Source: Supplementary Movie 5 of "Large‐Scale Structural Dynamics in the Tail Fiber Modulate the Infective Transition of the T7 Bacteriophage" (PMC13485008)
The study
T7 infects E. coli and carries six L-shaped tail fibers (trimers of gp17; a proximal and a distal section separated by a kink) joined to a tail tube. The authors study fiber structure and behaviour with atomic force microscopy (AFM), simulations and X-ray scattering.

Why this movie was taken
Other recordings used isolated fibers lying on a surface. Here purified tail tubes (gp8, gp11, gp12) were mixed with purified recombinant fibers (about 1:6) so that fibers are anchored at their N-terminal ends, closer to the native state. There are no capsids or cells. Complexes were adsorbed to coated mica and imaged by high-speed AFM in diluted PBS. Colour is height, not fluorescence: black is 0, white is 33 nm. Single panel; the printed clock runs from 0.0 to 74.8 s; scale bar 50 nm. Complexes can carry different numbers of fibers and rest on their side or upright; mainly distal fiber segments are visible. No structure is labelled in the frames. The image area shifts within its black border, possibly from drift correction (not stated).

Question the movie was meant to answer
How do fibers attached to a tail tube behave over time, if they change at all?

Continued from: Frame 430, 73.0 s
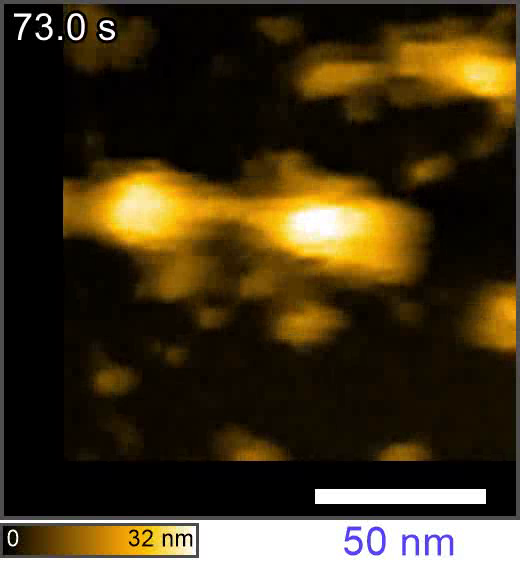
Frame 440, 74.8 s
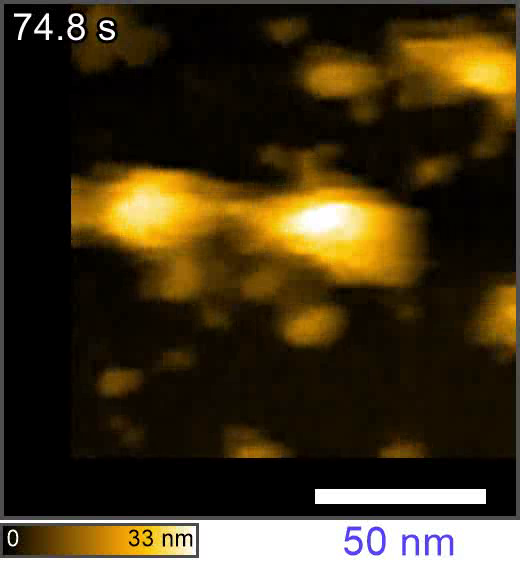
The fiber candidate above the taller body unfolds from its compact shape and ends the recording forked, so a tethered fiber site is still moving after 75 s. The side lobe seen at 73.0 s becomes a low arch around a hollow by 73.3-73.5 s, as if the distal part curved back toward the core. By 73.8 s the arch opens into an arm toward the bridge, and the stem moves about 5 nm back toward its earlier place, so the shift of the base is partly reversible. At 74.5 s a second, smaller arm points the other way from the same stem, and at 74.8 s both arms are clear, their ends about 18 nm apart. Because the fork appears in two successive scans, two fibers sharing the site are a serious possibility, and my earlier one-fiber account of the full swing is less secure; one segment switching rapidly during each scan could also appear at both ends.

The tall bodies and bridge stay where they were, so the motion is peripheral and probably thermal, with tip pushing not excluded.

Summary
T7's tail tube anchors gp17 fibers by their N-termini, leaving the distal parts free to move; on a phage, as known from other work, the virion recognises lipopolysaccharide. Here two tall bodies, about 31-33 nm high and probably upright tubes, keep their roughly 50 nm spacing for 74.8 s. The bridge between them never parts, but low protein fills the gap beneath it from 24.8 to 28.5 s and again, lastingly, from 44.7 s.

The fiber candidate above the taller body alternates pauses with fast switches. Its tip stays within about 3 nm until 11.2 s while its stem bends, then flips about 15 nm in one 0.26 s scan and swings repeatedly to 23 s. It reaches about 26 nm at 25.5 s, pauses from 26 to 34 s, swings again, and pauses from about 52 to 57 s. From 64 s its base sits some 10 nm nearer the bridge and the arm mostly lies over the bridge; it ends forked. Thermal motion, checked by weak mica contacts, probably explains this, but the tip may contribute. Prongs on the taller body's outer flank do not persist between scans and may be tip tracking.

Two changes last: a low patch arrives beside a neighbouring complex at about 24.2 s, and that neighbour's flank collapses at 51.3 s.

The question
The movie answers partly. A candidate distal segment, apparently tethered to a stable core, keeps changing posture and never settles for good. It is hooked at 0.0 and 23.0 s, leans away from the bridge at 12.8 and 40.8 s, is nearly upright at 57.4 s, lies over the bridge at 66.4 s and is forked at 74.8 s. Reversals at 11-23 s argue against one-way sticking or damage, but the late shift of its base shows that not everything simply repeats. Not all sites move equally. The movie cannot establish fiber identity or number, whether bending occurs at the anchor or the kink, how fast the swings are, or how much the tip drives them.

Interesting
1. Pause and flip. The outer end pauses for seconds (0-11, 26-34 and 52-57 s) and changes sides within single scans. Weak, reversible mica contacts could resemble binding to a host surface. Confidence is high for the pauses, low for the analogy. Compare dwell times across many fibers, salt concentrations and lipopolysaccharide-coated surfaces.

2. A long reach, a bend, or two fibers. The usual 17-20 nm segment becomes a column of about 26 nm at 25.5 s, longer than one arm of an isolated fiber, and two arms appear at 74.8 s. This could be one fiber opening at its kink, two sharing a site, or contact with the newly landed patch. Confidence is low. Image tubes carrying one fiber, or fibers with a tagged tip or stiffened kink.

3. Unequal mobility and a moving base. The upper site moves while the lobe beneath the other body stays within half a nanometre of its place on mica, and late on the upper site's base shifts too. Mica may restrain some fibers. Confidence is moderate for the difference, low for the cause. Vary surface chemistry, tip force and scan direction to separate tip pushing from thermal motion.

